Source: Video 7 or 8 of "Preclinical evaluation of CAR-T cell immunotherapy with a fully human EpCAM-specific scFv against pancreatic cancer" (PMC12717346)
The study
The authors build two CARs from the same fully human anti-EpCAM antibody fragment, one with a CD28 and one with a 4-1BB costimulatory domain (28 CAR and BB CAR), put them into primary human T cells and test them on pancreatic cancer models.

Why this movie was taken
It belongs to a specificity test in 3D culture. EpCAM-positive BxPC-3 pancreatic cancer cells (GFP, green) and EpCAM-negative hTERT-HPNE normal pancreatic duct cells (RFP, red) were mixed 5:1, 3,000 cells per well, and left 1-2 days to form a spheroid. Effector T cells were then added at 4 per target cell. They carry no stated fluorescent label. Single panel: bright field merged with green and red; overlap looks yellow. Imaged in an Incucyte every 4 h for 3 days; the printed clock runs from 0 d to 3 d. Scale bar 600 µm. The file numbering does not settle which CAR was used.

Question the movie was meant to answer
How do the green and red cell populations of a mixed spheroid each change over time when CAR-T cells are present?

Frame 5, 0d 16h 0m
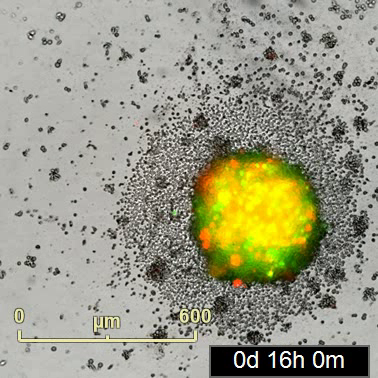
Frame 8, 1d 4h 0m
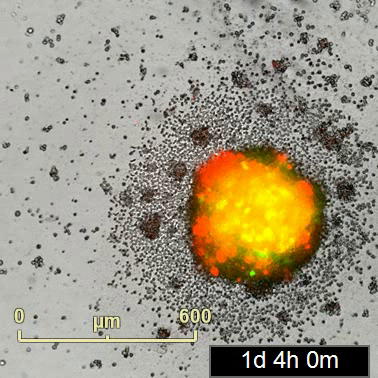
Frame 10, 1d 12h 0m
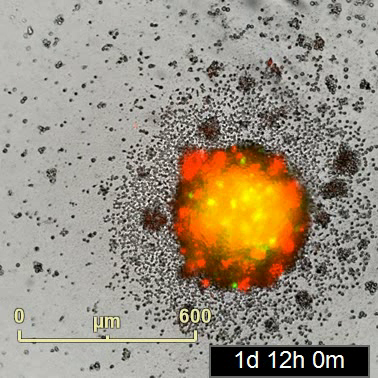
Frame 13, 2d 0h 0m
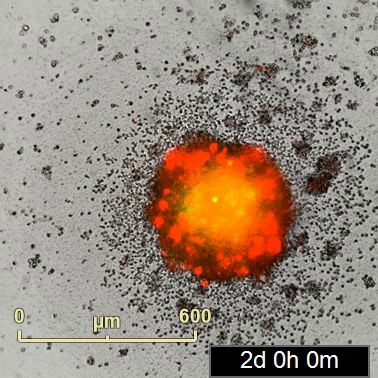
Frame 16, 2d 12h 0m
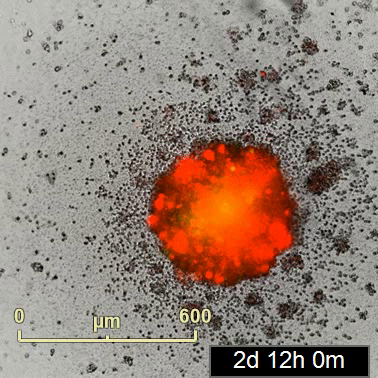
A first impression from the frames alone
The microtissue widens while its majority cell type disappears. The spheroid grows from about 400 to about 500 µm across while GFP from the 5:1 BxPC-3 majority falls almost to nothing. Simple killing should shrink or loosen it. Something must fill or inflate the space: infiltrating or dividing T cells, HPNE expansion, swollen or loosely packed corpses, or flattening of a softened tissue into a wider disc. The flattening option matters because width alone does not show volume. The dark, weakly RFP-positive shell favours T-cell accumulation, but this is inference.

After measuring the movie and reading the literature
Spheroid widens while T cells kill its cancer cells
As CAR-T cells remove most of the cancer-cell signal from this mixed spheroid, its outline gets wider rather than smaller, but after the first 16 hours it widens no more clearly than a control spheroid whose cancer cells live, and other groups have already reported the effect.

The cause cannot be tested in these movies: T cells are unlabelled and thickness is invisible. The widening itself is real. In the blue channel, which carries neither reporter, the body grows from 405 to 544 µm over three days, or from 396 to 514 µm with a stricter mask, while displayed green falls about 70%.

The control narrows what this means. With control T cells, one mixed spheroid also widens, area x1.33 against x1.69 and x1.51 in the two mixed CAR wells. Much of the main movie's advantage comes early, partly from settling and an attached clump. From 16 h, the reader's window, main widens x1.22-1.26 and the control x1.22-1.27; only the second CAR well stands higher, x1.33-1.41. With one well each, an excess over control is not established. Yet the control's green rises 46%, so living tumour cells can account for its growth, while the CAR wells keep width as that signal disappears. A dark shell also forms in 2 of 2 mixed CAR wells and not in the control.

The clearest case has no HPNE cells. In one BxPC-3-only CAR movie, width barely changes while green collapses; then the black body nearly doubles in area between 36 and 72 h, against x1.07-1.16 in two single controls. HPNE expansion is therefore not required. In Fig. 3A the enlarged black body appears at 4:1 for both CARs, but not clearly at 2:1 or 1:1, as expected if T-cell number matters. Accumulating, probably dividing T cells are the best candidate, supported by dye dilution in 2D.

T cells alone filling a sphere would need 70,000-137,000 extra cells here, when about 12,000 were added. Flattening or loosening probably contributes and might suffice. The first reader's warning that width is not volume is right; the weakly red shell is poor evidence, since distant clumps share the tint.

The source paper pictures the effect in Fig. 3A and 3D without measuring size and invokes loosening for the red rise. The nearest paper, PMC12486019, reports larger bright-field diameter despite CAR-T killing, blames T-cell accumulation and loosening, and finds smaller volume by tomography. PMC8744335 and PMC12839577 report related enlargement.

The observation is confirmed and already known. Only the late growth after green is lost is left, from one movie and the paper's own figure; a side view and CD3+ counts at 36 and 72 h would decide whether it is volume.

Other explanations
(a) Flattening or loosening alone, no added volume: about 23%. For: constant volume needs thickness of only x0.55 in main and x0.41 in MOESM6; side views in PMC12839577 and OCT in PMC12486019 show collapse or volume loss while diameter grows. Against: nothing decisive; the core is clipped to black from the start, so thickness is untestable here. (b) HPNE expansion as main cause: about 9%. For: red signal rises and red lobes bulge at the rim. Against: the largest widening is in the HPNE-free well (1 of 1); displayed red plateaus after 36 h, though clipping weakens that. (c) Swollen corpses as main cause: about 5%. Against: MOESM6 stays at 360-376 µm while most GFP is lost (0-28 h) and grows afterwards. Delayed swelling is not excluded. (d) Threshold, focus or settling artefact for the whole rise: about 3%; four mask settings agree on its direction, but settling does inflate the first step.

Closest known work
Nearest: PMC12486019 (passages opened). Bright-field diameter of HER2 CAR-T-treated BT474 spheroids increased despite cell death, attributed to peripheral CAR-T accumulation that loosened the structure; OCT found reduced height, diameter and volume. Same paradox and explanation; differs in tumour, 12 h span, one target cell type. PMC8744335 (passages opened): HER2-CAR-T-treated spheroids significantly larger than controls, credited to swelling and bound CAR-T cells; cites a similar observation by Szöőr et al., which I did not find or read. PMC12839577 (passages opened): B7-H3 CAR-T on DU 145, bottom-view diameter 300 to 450 µm over 9 days while side view collapses. Left as new: only the setting (mixed antigen-positive/negative spheroid) and continued growth after GFP loss, the latter in 1 movie and visible in Fig. 3A.

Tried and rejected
Main movie's excess over control as a CAR effect: holds from 0 h, fails from 16 h. Subtracting control widening to say how much 'needs no CAR': rejected, since the control grows by live tumour cells. Core darkness as a thickness gauge: clipped at 0. Red tint of the shell as a marker: distant clumps are tinted too. Halo loss as T-cell recruitment: did not separate CAR from control. CAR identity of main not settled.

